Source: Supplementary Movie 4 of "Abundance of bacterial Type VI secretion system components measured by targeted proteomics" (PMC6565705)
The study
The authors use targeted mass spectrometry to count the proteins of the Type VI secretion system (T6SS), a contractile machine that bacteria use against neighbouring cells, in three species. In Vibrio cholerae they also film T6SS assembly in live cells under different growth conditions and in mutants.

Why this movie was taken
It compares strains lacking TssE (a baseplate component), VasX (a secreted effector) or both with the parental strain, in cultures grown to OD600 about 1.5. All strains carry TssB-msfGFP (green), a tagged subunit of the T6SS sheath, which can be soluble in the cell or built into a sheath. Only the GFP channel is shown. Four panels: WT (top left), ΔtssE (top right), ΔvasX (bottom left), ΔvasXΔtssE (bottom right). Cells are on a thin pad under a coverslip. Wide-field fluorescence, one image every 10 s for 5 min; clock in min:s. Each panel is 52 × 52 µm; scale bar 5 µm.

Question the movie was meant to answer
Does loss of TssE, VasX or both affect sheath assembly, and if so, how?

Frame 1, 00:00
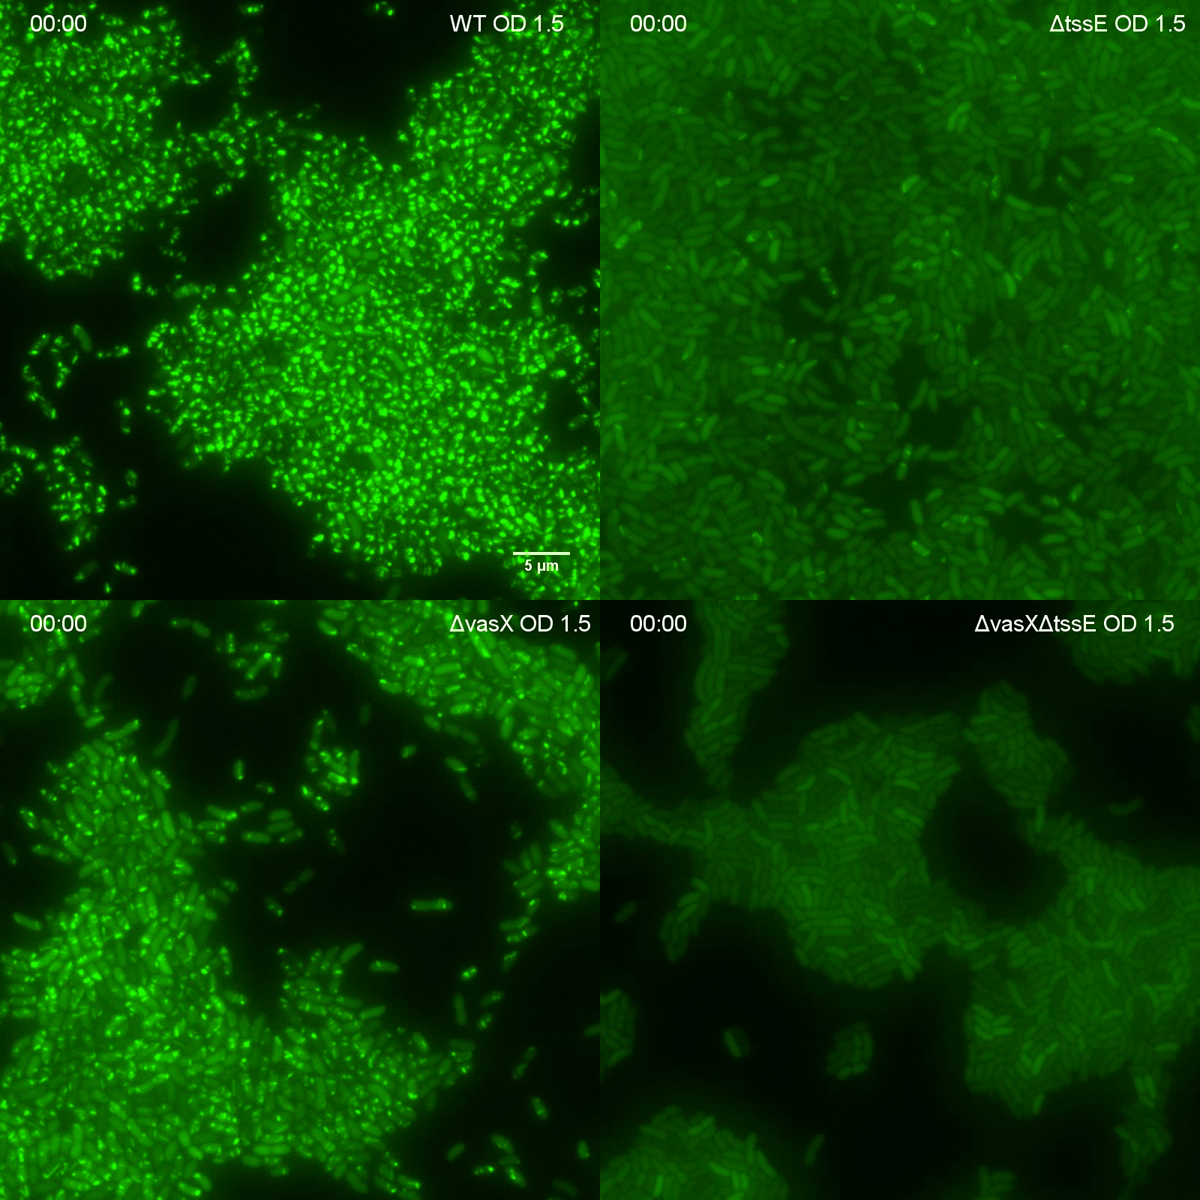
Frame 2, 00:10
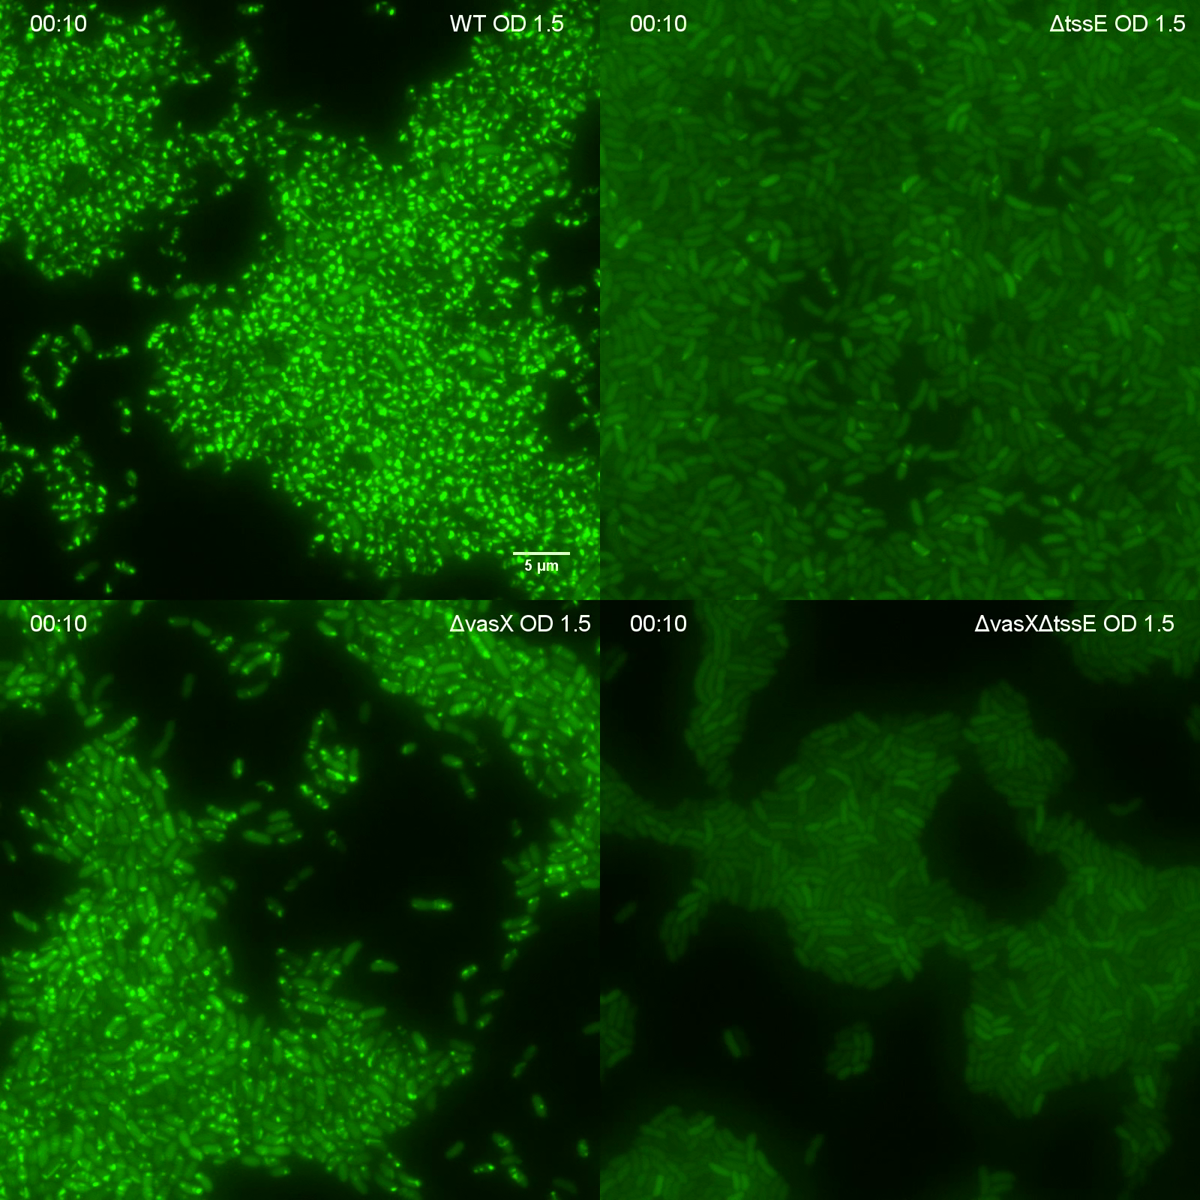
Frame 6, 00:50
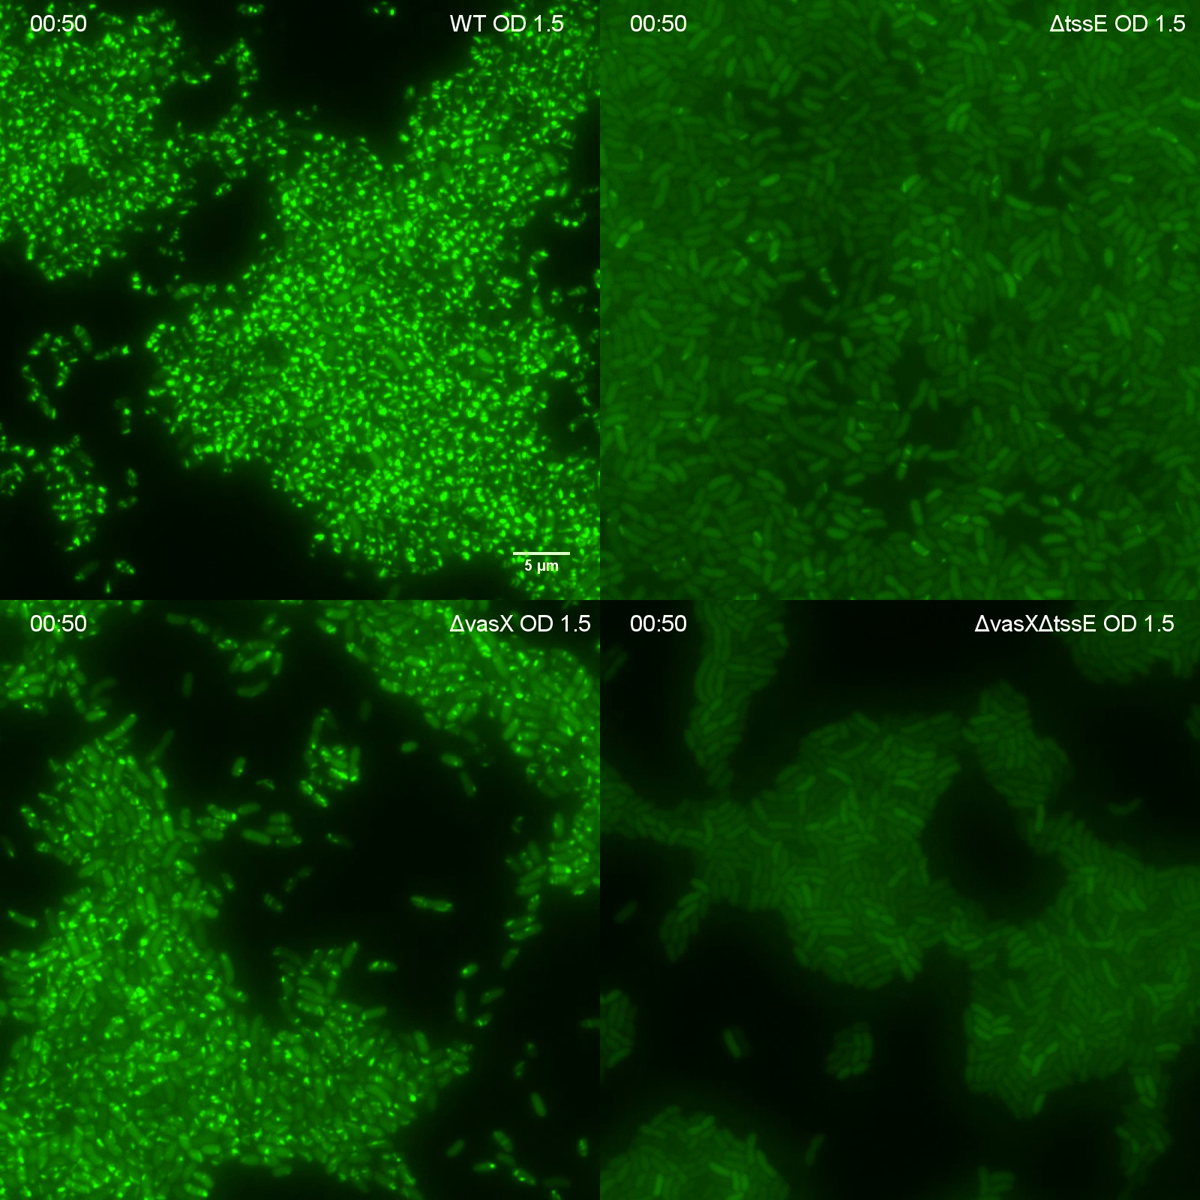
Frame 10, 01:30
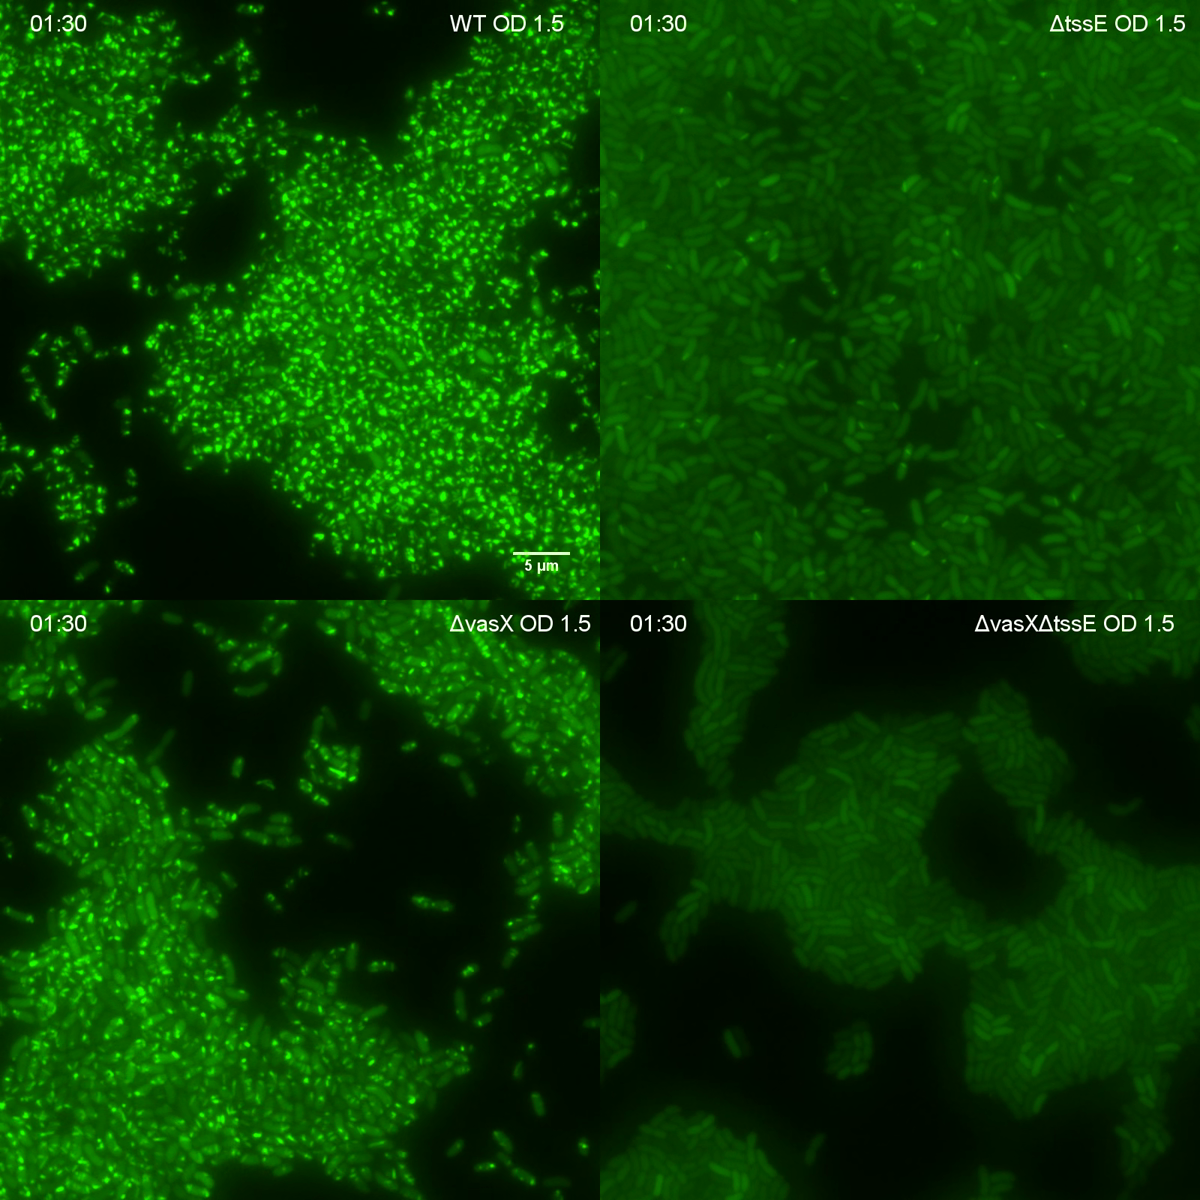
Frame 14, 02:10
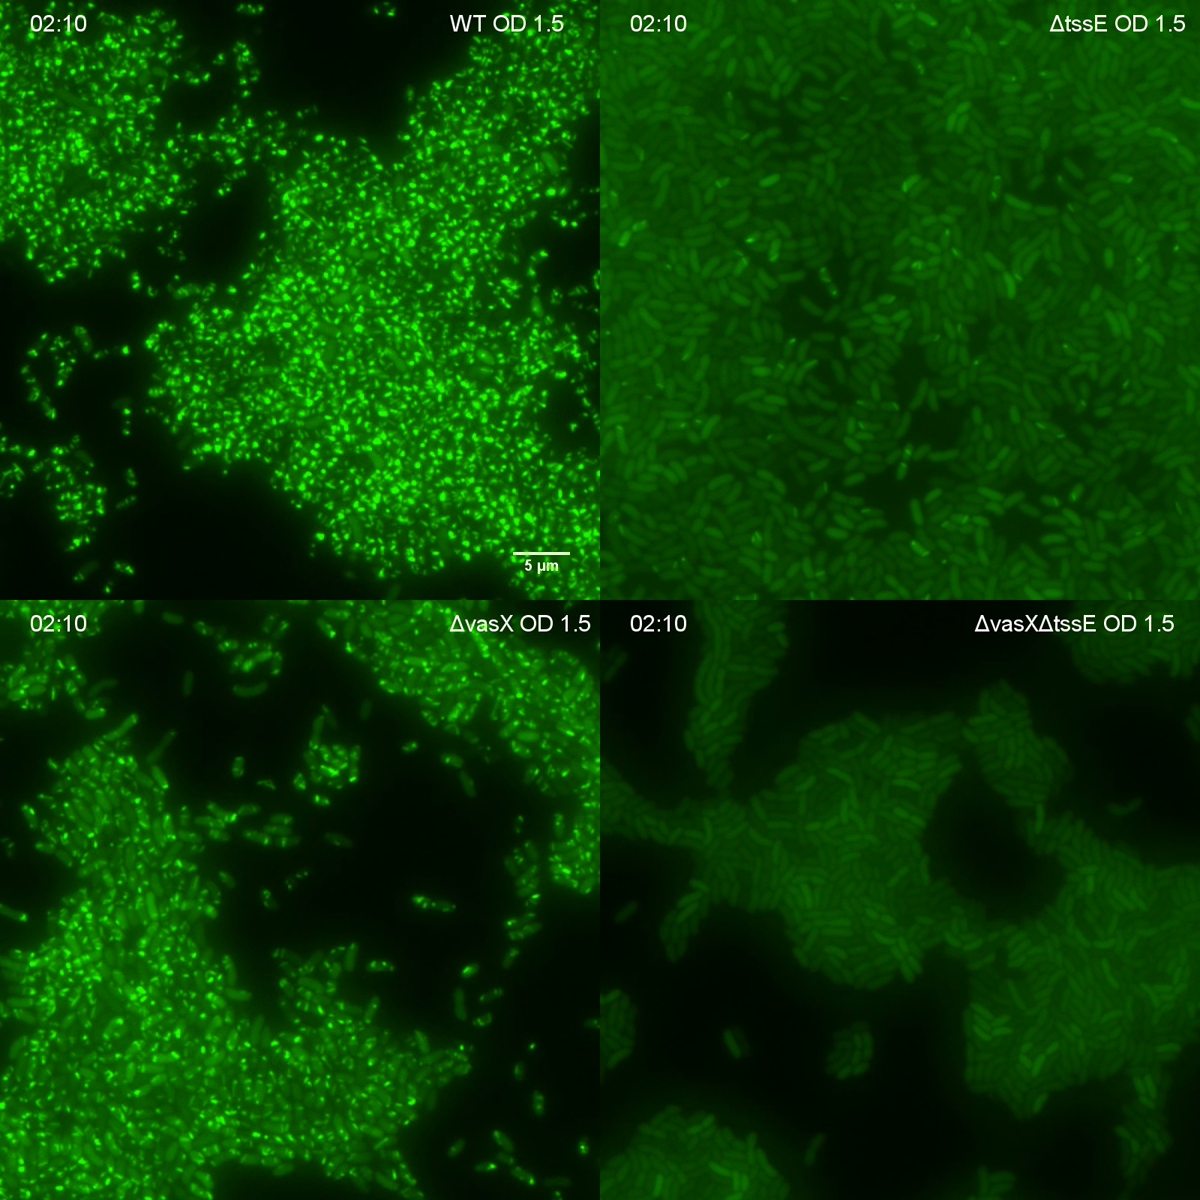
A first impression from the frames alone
ΔvasX cells gain sheath foci during the five minutes while the parental number stays level. The movie compares strains as if each were at steady state, but ΔvasX is not. My notes record roughly two thirds more distinct foci by 05:00, spread over the field, with little change in the parent. Individual loose cells move both ways, so turnover is real and gains outweigh losses. Inference: initiation may have been suppressed by handling or mounting and is recovering, or pad contact may stimulate assembly in cells that start with a large soluble pool. If so, the apparent ΔvasX defect depends on when the field is imaged. A focus drift that makes foci crisper could explain part of the rise.

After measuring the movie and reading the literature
Sheath spots increase during filming in one mutant
In the single film of densely packed cholera bacteria lacking VasX at the later growth stage, more of the tagged weapon-sheath protein gathers into bright spots over five minutes while the parent strain stays level, so the apparent size of the mutant's defect depends on when in the film it is measured; the cause is untested.

What could not be tested comes first. There is one ΔvasX field at OD 1.5, no second field, and no record of time since mounting, light or oxygen. The cause is therefore inference.

The T6SS sheath protein is either spread through the cell or built into sheaths, seen as bright spots. In this field the spots increase: 1.22- to 1.38-fold in raw counts, 1.26- to 1.54-fold after bleach scaling, while WT stays at or just below 1. Light held in spots goes from 2.24 to 3.68% of total; WT 4.92 to 4.95%; double mutant zero. Total light falls alike in ΔvasX and WT, so protein is redistributed. All five regions rise, and in the patches some evenly filled cells become spotted (examples).

The loose cells do not carry it: of ten, foci rise in four and fall in three, and the even signal is not depleted on average. Their spots mainly brighten.

Focus drift is not enough. Spot width is flat. Cell edges away from spots blur slightly until frame 22 while spot light rises; they sharpen afterwards, so focus may add to the last part. ΔvasX cells move much more than WT early on, so settling onto the pad remains a serious rival.

Is it about VasX? A WT field at OD 2.18, also starting bright and even, rises after bleach scaling, less in raw counts, and partly falls back. ΔvasX at OD 0.6 falls. But only 2 of 11 untreated TssE-containing fields rise clearly, and WT at OD 3.21, evenly bright, does not. A general mounting or imaging transient is my best guess, at 45%.

The reader's cause, recovering initiation, is not established: gross gains fall, and so do losses. Longer spot survival (0.66 to 0.92) would suit slower removal, but early motion confounds it, and WT OD 2.18 shows rising losses.

The paper gives 1.78 against 2.77 structures per cell, with no time after mounting in the parts I read. On my measure the ΔvasX/WT ratio moves from 0.46 to 0.74 within the film. The defect keeps its direction; its size at OD 1.5 depends on timing. The OD 0.6 defect is not touched. I found no report of this drift. It is a useful caution and modest biology.

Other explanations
1. Slower removal of spent sheaths (energy or oxygen loss in packed cells), a mechanism inside the transient. For: survival lengthens, losses fall, gains in number mostly in patches. Against: early motion confounds survival; in WT OD 2.18 the rise comes with increasing losses (0.051 -> 0.101). About 25%.
2. Faster initiation after mounting, contact or light, also inside the transient. For: spots appear in even cells. Against: births 8 -> 7 per frame; gross gains fall. About 20%.
3. Cells settling into the focal plane. For: ΔvasX cells move far more than WT early (1.65 against 0.31 px per 30 s), and motion declines as foci gain. Against: rise continues after motion levels; edges do not sharpen up to frame 22. About 25% as main cause.
4. Focus drift. Against: measures above. For: edges sharpen after frame 22 as excess rises; in WT OD 2.18 the 90th-percentile edge also rises with the excess (0.0601 -> 0.0645). About 10%.
5. Bleaching raising contrast: raw counts rise too; WT and double mutant do not. About 3%.
6. A state of this culture or field, or a VasX-specific slow start: one field only, so not excluded. About 17%.
7. Sharing of parts between sister cells: untested.
Items 1 and 2 subdivide the 45% above; 3 to 6 are alternatives to it.

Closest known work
Nearest opened besides the source: PMC5511345 (passages). Same species and sheath tag; ΔvgrG1ΔvasX cells build fewer sheaths in 2 min (1.57 against 4.44), and VgrG2 exchange between sister cells permits assembly within 5 min. It gives rates; no rise over time in the passages read. PMC6565705 (opened): the same movies, single averages. Left as new: the within-film rise in one ΔvasX field, and its effect on the measured defect. PMC11881912 (abstract only): P. aeruginosa assembles T6SS after envelope damage; different species and trigger. PMC8668125 (abstract only): effectors modulate assembly in Aeromonas. Vettiger & Basler 2016 (reuse of parts by sister cells) was not found in the search and not read.

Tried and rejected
Insufficient as main cause: focus drift, bleaching contrast. VasX specificity: not supported but not excluded. Spreading wave: onset map shows no obvious front. Slowed turnover as a shown mechanism: withdrawn, because early motion lowers survival. Conversion of loose cells in general: rejected by 4 up, 3 down of 10. ΔtseL-tsiV1ΔtssE (438 -> 619 scaled, 438 -> 338 raw): scaling effect with frozen spots. A check gave no output, replaced by a check. The pool-loss window test of a check was cut off and is not used.

